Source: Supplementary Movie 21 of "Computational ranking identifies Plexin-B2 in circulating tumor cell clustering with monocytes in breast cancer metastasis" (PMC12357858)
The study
The authors rank adhesion proteins in breast cancer using proteomic and patient data, then test in cultured cells, patient blood and mice what PLXNB2 does in tumour cells and in their interactions with white blood cells.

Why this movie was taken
It is one of a pair of co-cultures comparing tumour cells sorted for high or low PLXNB2; this is the high one. The tumour cells come from TN1, a human triple-negative breast cancer grown as a patient-derived xenograft in mice, and carry a luciferase-eGFP label (green). They are mixed with THP1 human monocytic cells (yellow to orange); the methods give 1 tumour cell to 4 immune cells for such mixtures. The text says these cells were kept on collagen-coated plates. Single panel, imaged in an IncuCyte live-cell imager. Scale bar 300 µm; field 1.70 x 1.27 mm. Nine frames, no clock printed; the frame interval is not stated. The green background is uneven across the field.

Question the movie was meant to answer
How are PLXNB2-high tumour cells and monocytes arranged relative to each other over time, and does this change?

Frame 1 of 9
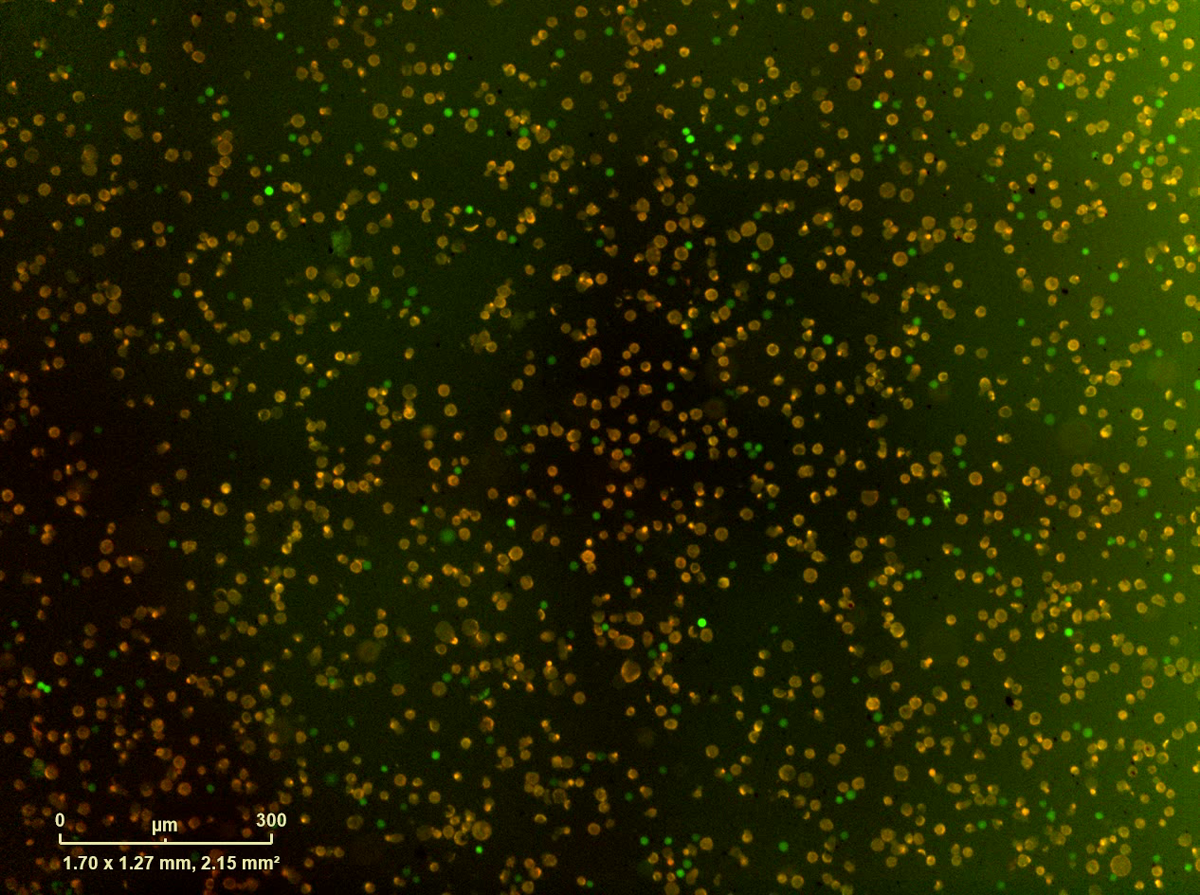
Two human cell types share a collagen-coated plate here: triple-negative breast tumour cells sorted for high PLXNB2, marked by eGFP, and THP1 monocytes, which normally grow in suspension as round, weakly adherent cells. In human stem-cell colonies, Plexin-B2 alters actomyosin tension and cell-cell and cell-matrix adhesion through RAP1/2 (PMC8517024), and class 4 semaphorins on neighbouring cells can engage it. PLXNB2 on tumour cells could therefore promote tumour-tumour clustering, tumour-monocyte contact, or both. The experiment asks whether cells that start mixed and separate come to sit together; only the PLXNB2-low partner movie can tie any such change to PLXNB2 level.

At this point the culture is essentially a dispersed mixture. Monocytes outnumber tumour cells about five to one, close to the 1:4 seeding, and lie mostly singly or in loose pairs and short chains. Nearly all tumour cells are compact and round, so they have probably not spread on the collagen. Two exceptions stand out: a broad, thin, pale cell to the left of centre, probably spread and with no monocytes attached, and a small jagged one right of centre. About 60% of tumour cells have a monocyte within roughly a cell diameter, which random placement at this density could produce. Many monocytes carry their label as a rim with a bright cap on one side, suggesting surface-associated label or cell polarity. The eGFP level varies widely between tumour cells, reflecting uneven reporter expression, focal depth or cell health.

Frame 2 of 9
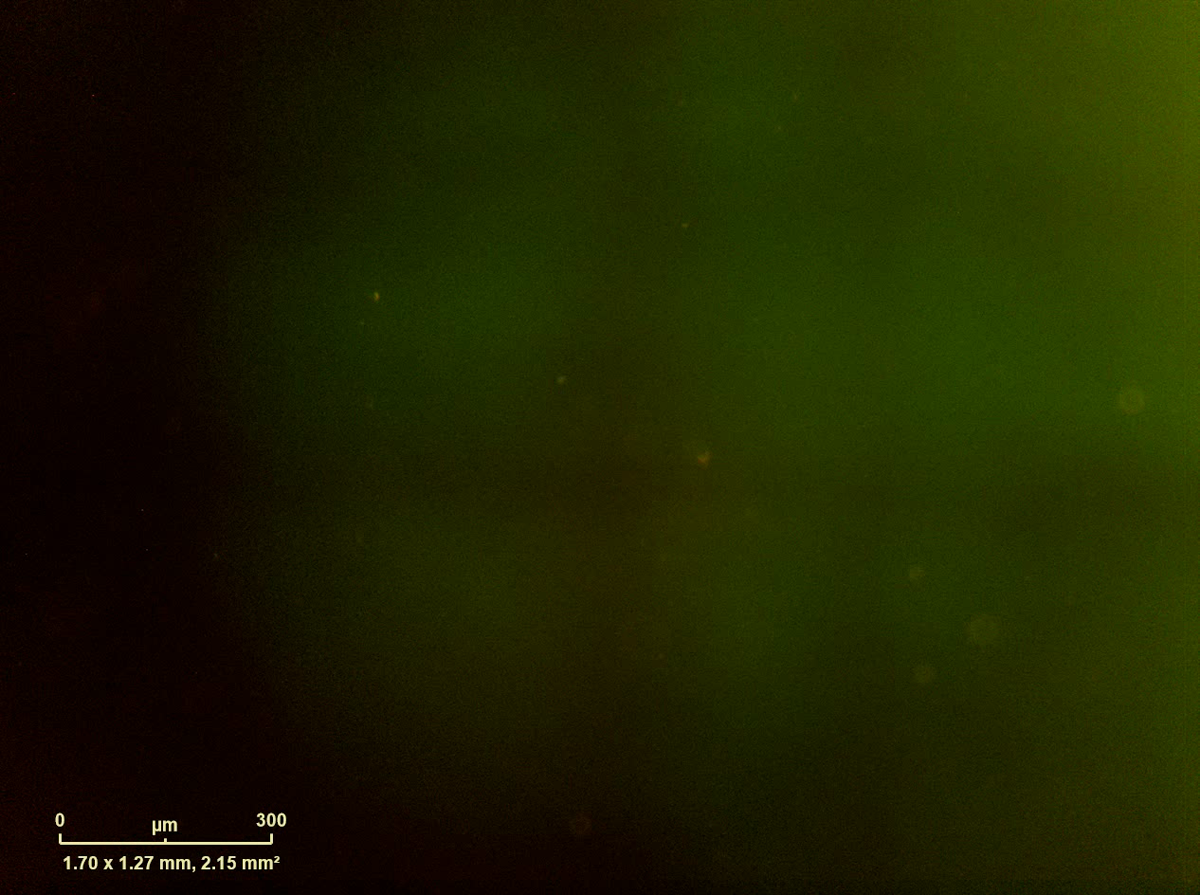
The cells' arrangement cannot be followed over this interval: tumour cells and monocytes both drop out of view across the whole field, most likely because the imager focused off the cell layer. Biology explains this poorly. Tumour cells hold eGFP inside the cell, whereas monocytes seem to carry their label mainly at the surface, so death or label loss should hit the two populations at different times and leave stragglers, shrunken bodies or fragments. Instead only a few small specks and faint, ring-like blurs remain, probably debris or cells lying away from the main layer.

Bulk displacement is the main alternative. Round, unspread tumour cells and suspension-type monocytes are held weakly and could be swept off by moving medium; if the cells reappear in later frames, a focus miss becomes much more likely. For now this frame gives no evidence of clustering, dispersal, killing or any PLXNB2 effect, and the dispersed mixture seen at the start remains the only usable baseline.

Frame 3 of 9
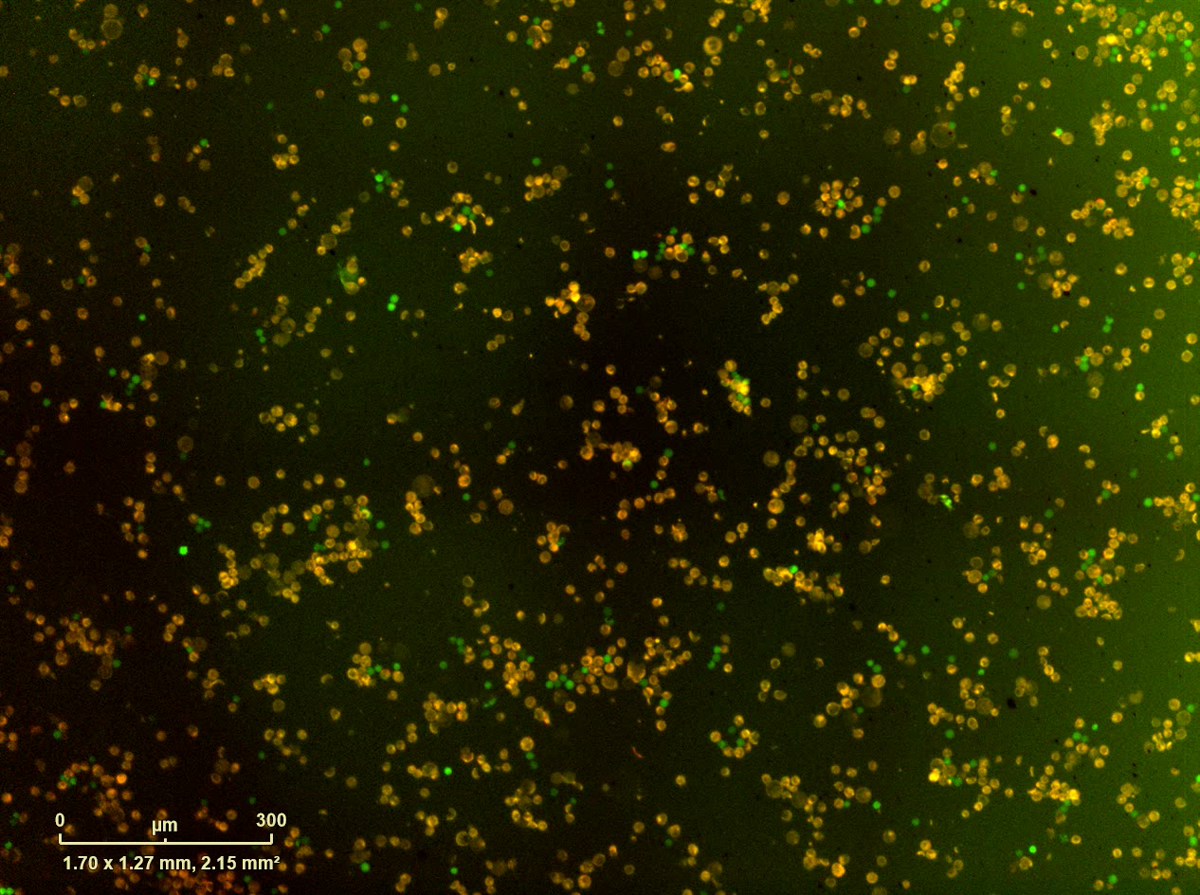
The monocytes and tumour cells are back in view as a dense, largely intact population, so the blank interval was almost certainly an imaging fault such as a focus miss rather than cell loss or killing. Compared with the dispersed start, the culture now looks patchier: monocytes sit in loose groups of roughly five to fifteen with open ground between them, though over 40% still touch nothing. Tumour cells have joined other cells more fully than monocytes have. About three quarters now have a monocyte within a cell diameter, against 60% at the start and about 55% expected if cells of both kinds were arranged at random within the same pattern. In one compact aggregate near the centre several tumour cells are packed tightly against monocytes, and the broad, spread tumour cell left of centre, bare at the start, now carries about three.

Many groups still contain few or no tumour cells, so monocyte-monocyte adhesion or drift of weakly attached cells could account for some of the patchiness, but neither alone explains the extra tumour-monocyte contact. PLXNB2 binding to semaphorins on monocytes could stabilise those contacts, but this is a guess. With the intermediate step unseen, active migration cannot be separated from passive collection. A few enlarged, dim monocytes may be swollen, dying or out of focus.

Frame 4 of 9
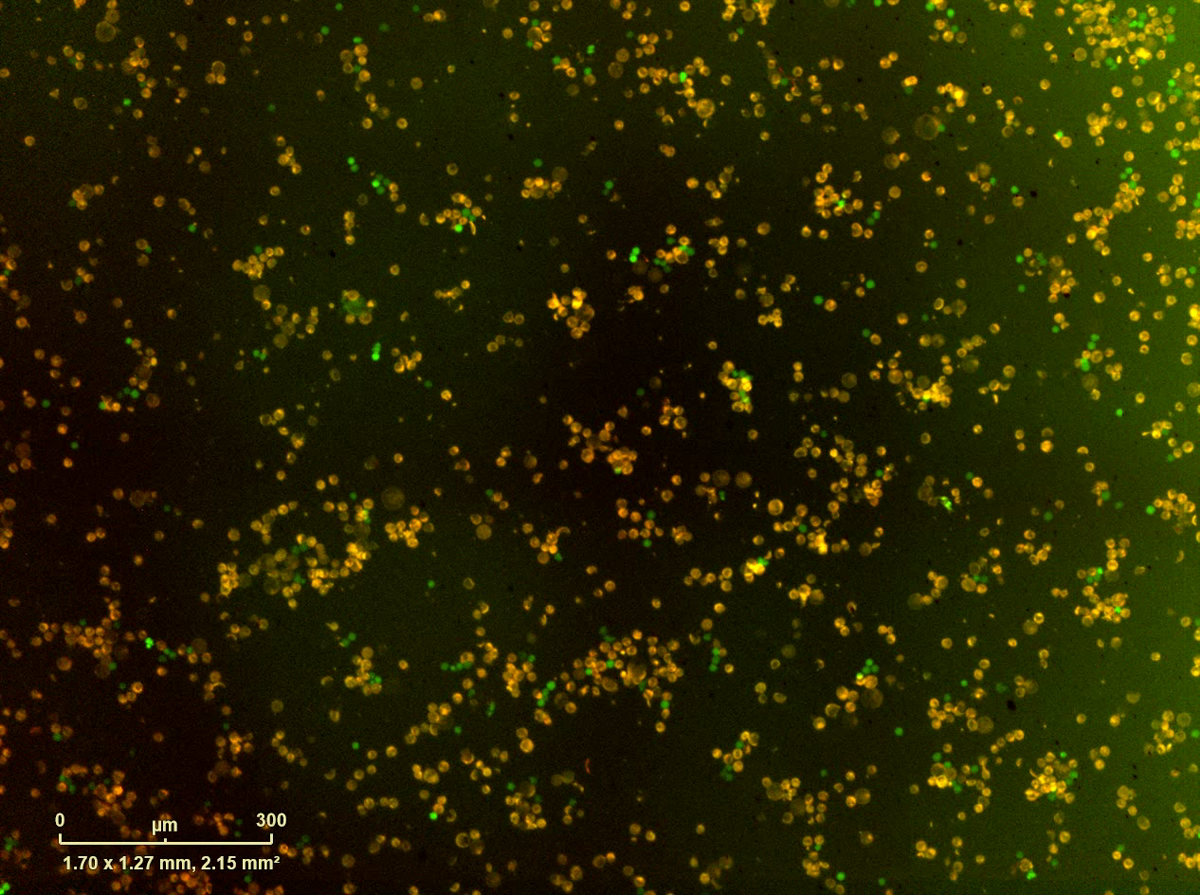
Monocytes are consolidating into tighter groups, and the groups that already existed act as stable cores. In the centre, scattered monocytes have closed into two adjoining clusters, a short chain has become a rosette, and the large lower group has packed more densely, leaving clearer ground between. Neighbouring groups tighten around separate centres, which a single sweep of medium would not produce. Local crawling plus adhesive capture is therefore more likely, though small eddies or settling could contribute. THP1 cells could adhere to each other through integrin LFA-1 and ICAM-1, a plausible mechanism not tested here.

Tumour cells take part in this more than their numbers suggest: nearly 40% now sit in groups of five or more cells, against about a fifth of monocytes, and roughly 80% lie beside a monocyte. The compact mixed aggregate holds its shape and its tumour cells, so those contacts outlast the interval, but it does not obviously grow. The spread tumour cell left of centre moves about 45 µm and keeps monocytes around its margin, now about four, so they are attached firmly enough to travel with it. A nearby bright tumour pair moves about 75 µm without gaining one. Elsewhere tumour cells remain round, in pairs or short chains at monocyte-group edges, and several stay alone. PLXNB2 might help retain mixed contacts, but this frame cannot show that.

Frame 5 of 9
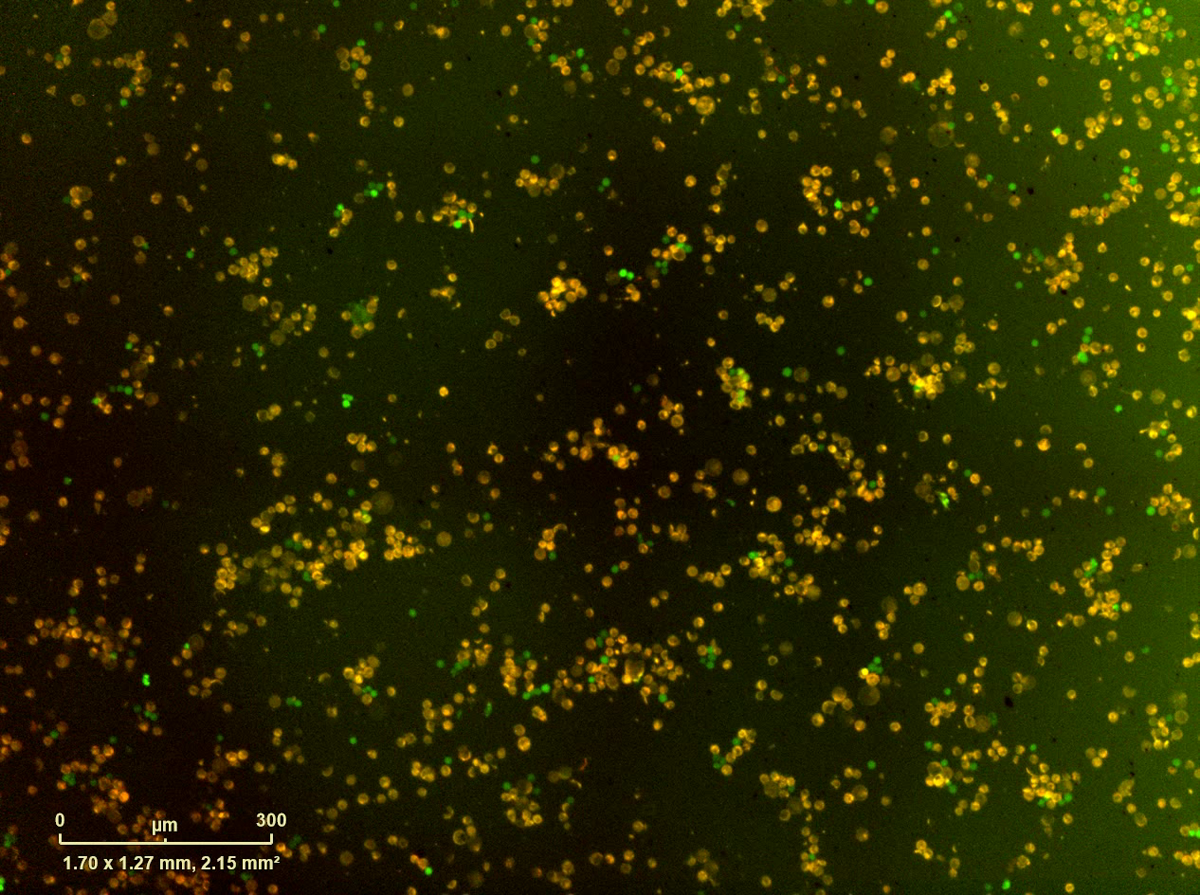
Cell contacts are now being sorted by stability, with little net growth in clustering. One monocyte group near the centre rounds from a loose two-part cluster into a compact rosette, as mutual adhesion would produce. Other groups open up: one in the upper right separates into looser parts, and a small mixed group below the centre loses contacts between its monocytes and tumour cells.

The compact mixed aggregate again keeps its place and its tumour cells, making it one of the most durable contacts here. Tumour-tumour bonds also hold: one bright pair turns and shifts by roughly 30 µm without separating. Left of centre, a bright tumour cluster travels about 80 µm and a monocyte group probably moves the same way, while another monocyte nearby stays put. The spread tumour cell close by shifts only about 13 µm and keeps its ring of monocytes. Cells across the field show no shared drift, so a general current does not explain the travel; crawling or a local eddy acting on loosely anchored cells could. PLXNB2 may strengthen lasting contacts, but monocyte-only groups persist too, so its role remains a guess.

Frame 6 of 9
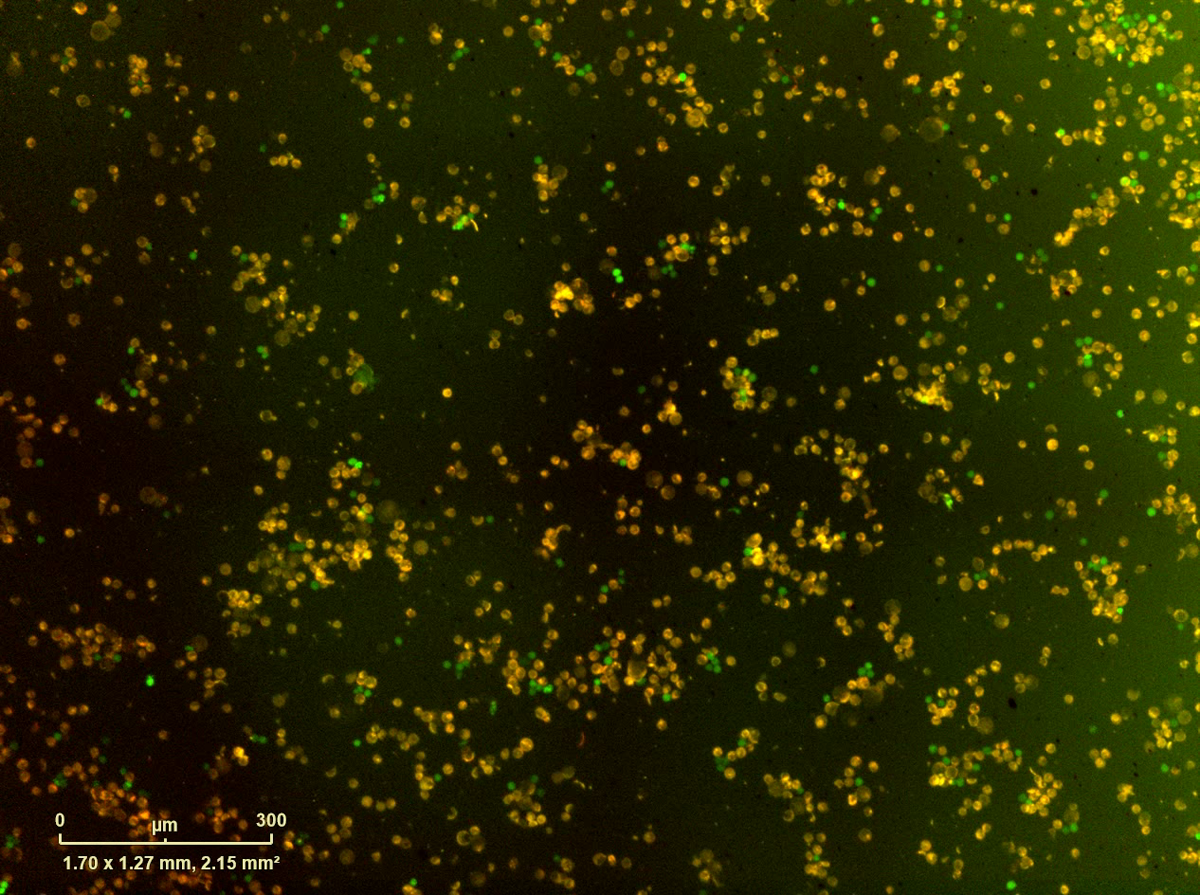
A tumour cluster and a monocyte group have now met left of centre. Three or so bright tumour cells travel about 90 µm together toward a small monocyte group, which itself moves about half as far, and the two end up touching, while a single monocyte nearby barely shifts. The spread tumour cell just above also moves about 90 µm in this interval, and it takes three or so attached monocytes with it, coming to rest beside two other monocytes that have hardly moved. A spread cell that passes stationary neighbours is probably crawling, so attached monocytes can be carried as cargo. The two tumour movements run in a similar direction, so a local current or uneven anchoring is not excluded. One new contact does not show attraction, and whether it lasts is the useful test.

Monocyte adhesion continues to reorganise groups. The large group's lower-left lobe breaks away but stays together, so bonds inside it outlast its links to the rest; the opposite end opens into a loose column. A chain above centre tightens into a clump. The central mixed aggregate again keeps its tumour cells, whereas a smaller mixed group below the large one loses monocytes while its tumour cells stay together. Mixed contacts therefore form and fail here, with no clear PLXNB2 effect.

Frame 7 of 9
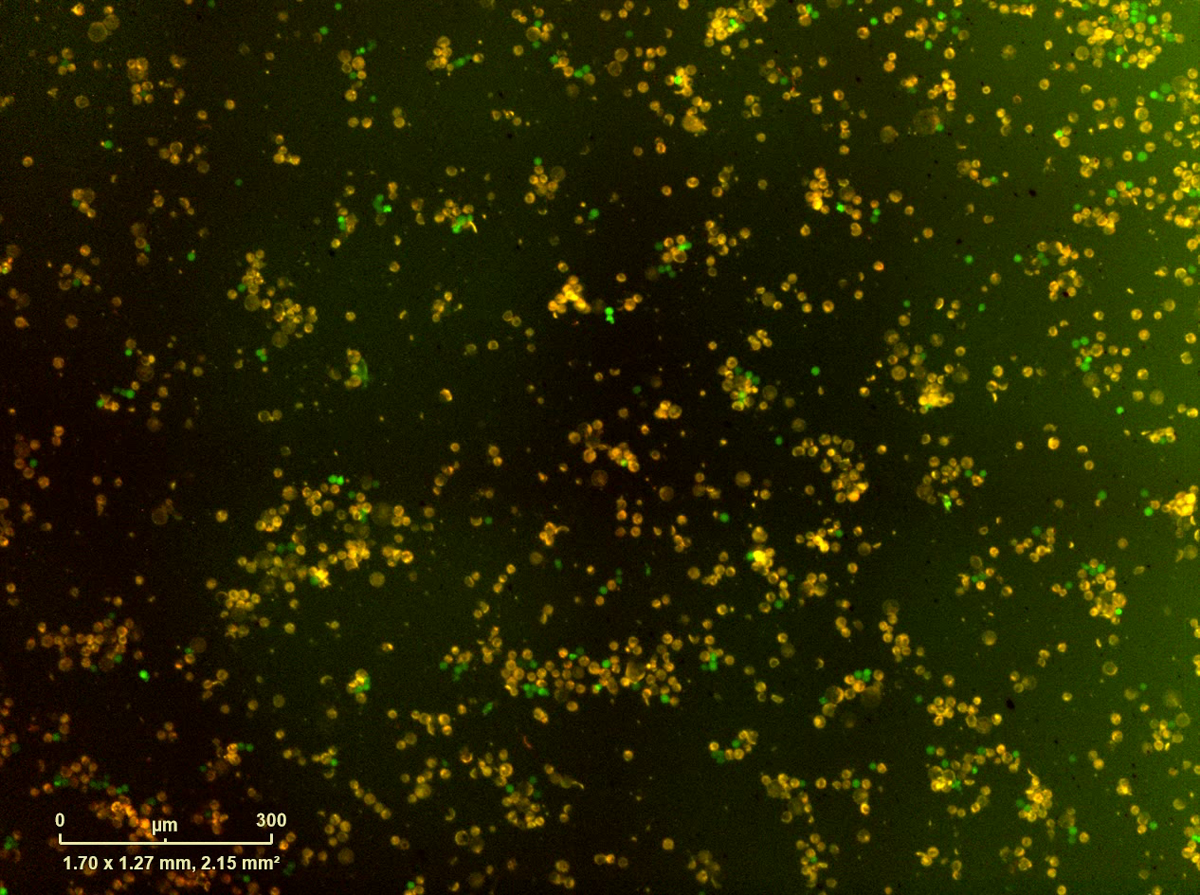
Monocytes are drawing into compact groups again, and some now include tumour cells. At the right edge, a loose monocyte group condenses into a dense aggregate, with tumour cells only at its border. A nearby chain of monocytes folds into a clump beside a tumour cell, as mutual adhesion would produce. Higher up, another chain breaks; its lower end probably joins the cells that now bridge a pair of nearly stationary tumour cells and a monocyte ring. Right of centre, more monocytes collect around one irregular tumour cell. Mixed groups here therefore grow mainly by monocyte movement, whether active or passive.

The central mixed aggregate still holds its tumour cells, the small mixed group that had opened below the large left-hand group packs together again, and bright tumour cells at the top of that large group stay beside monocytes as it opens into a ring. Near the centre, a small bright tumour cluster shifts about 60 µm and stops just short of a monocyte clump without joining it. A dim, out-of-focus monocyte beside it moves by the same amount in the same direction, so these cells probably travel attached. Capture looks contact-dependent rather than strongly attractive, and PLXNB2's role remains a guess.

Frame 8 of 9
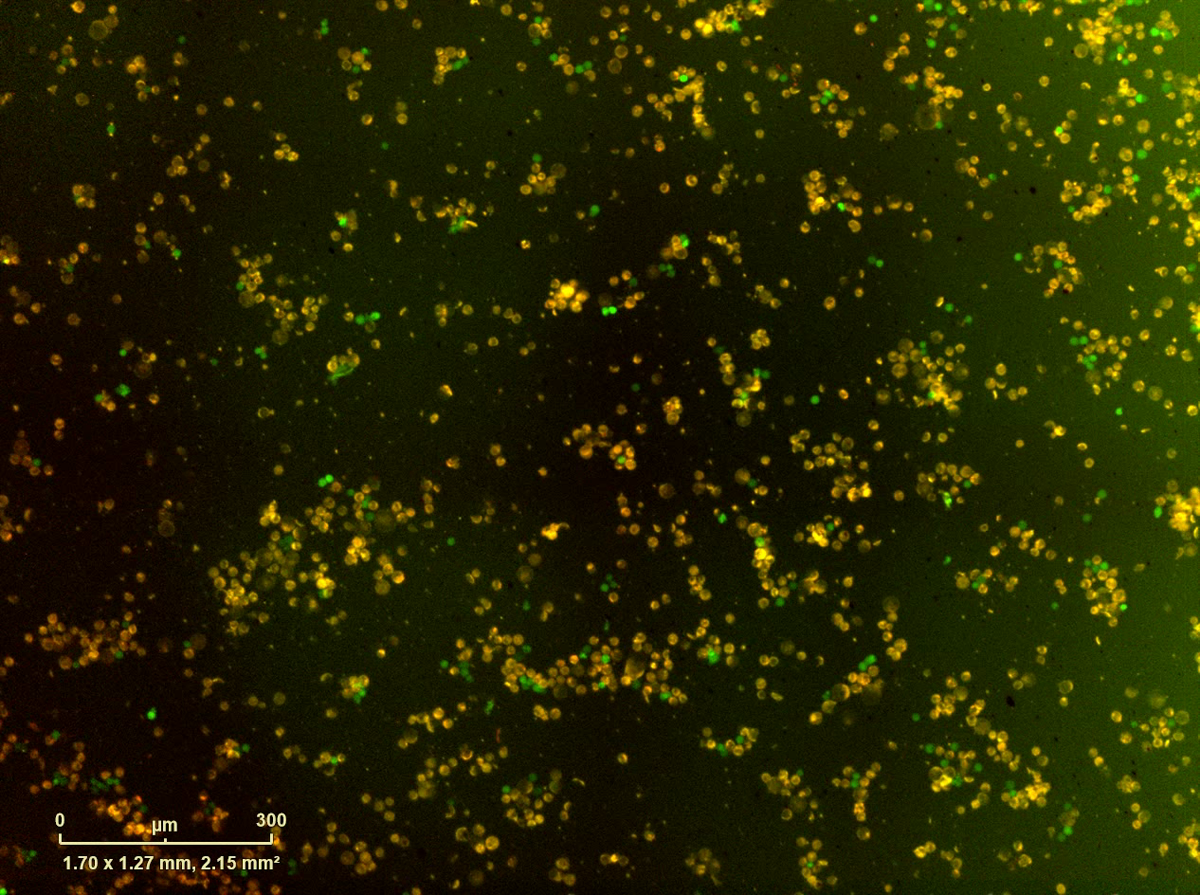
Monocytes are merging into larger groups again, and some hold tumour cells within them rather than only at the edge. Right of centre, a loose group and the compact clump below it close into one aggregate with tumour cells among the monocytes. Further right, scattered monocytes condense with tumour cells at the border, and an arc tightens around one tumour cell. Monocyte adhesion probably drives this, with tumour cells held once touched. Across the field about 86% of tumour cells now lie within a cell diameter of a monocyte, well above the roughly 55% expected from random arrangement, so contact between the two types is more than a by-product of monocyte crowding.

Contacts also still fail: a nearby monocyte arc splits into two clumps. The central mixed aggregate keeps tumour cells but loosens into a column, so lasting contacts need not be rigid. The small bright tumour cluster beside the central monocyte clump has only rotated in place, still next to the same dim monocyte and between two monocyte groups that it has not clearly joined. The spread tumour cell on the left keeps its attached monocytes. Some tumour cells remain alone. PLXNB2's part still needs the low-expressing comparison.

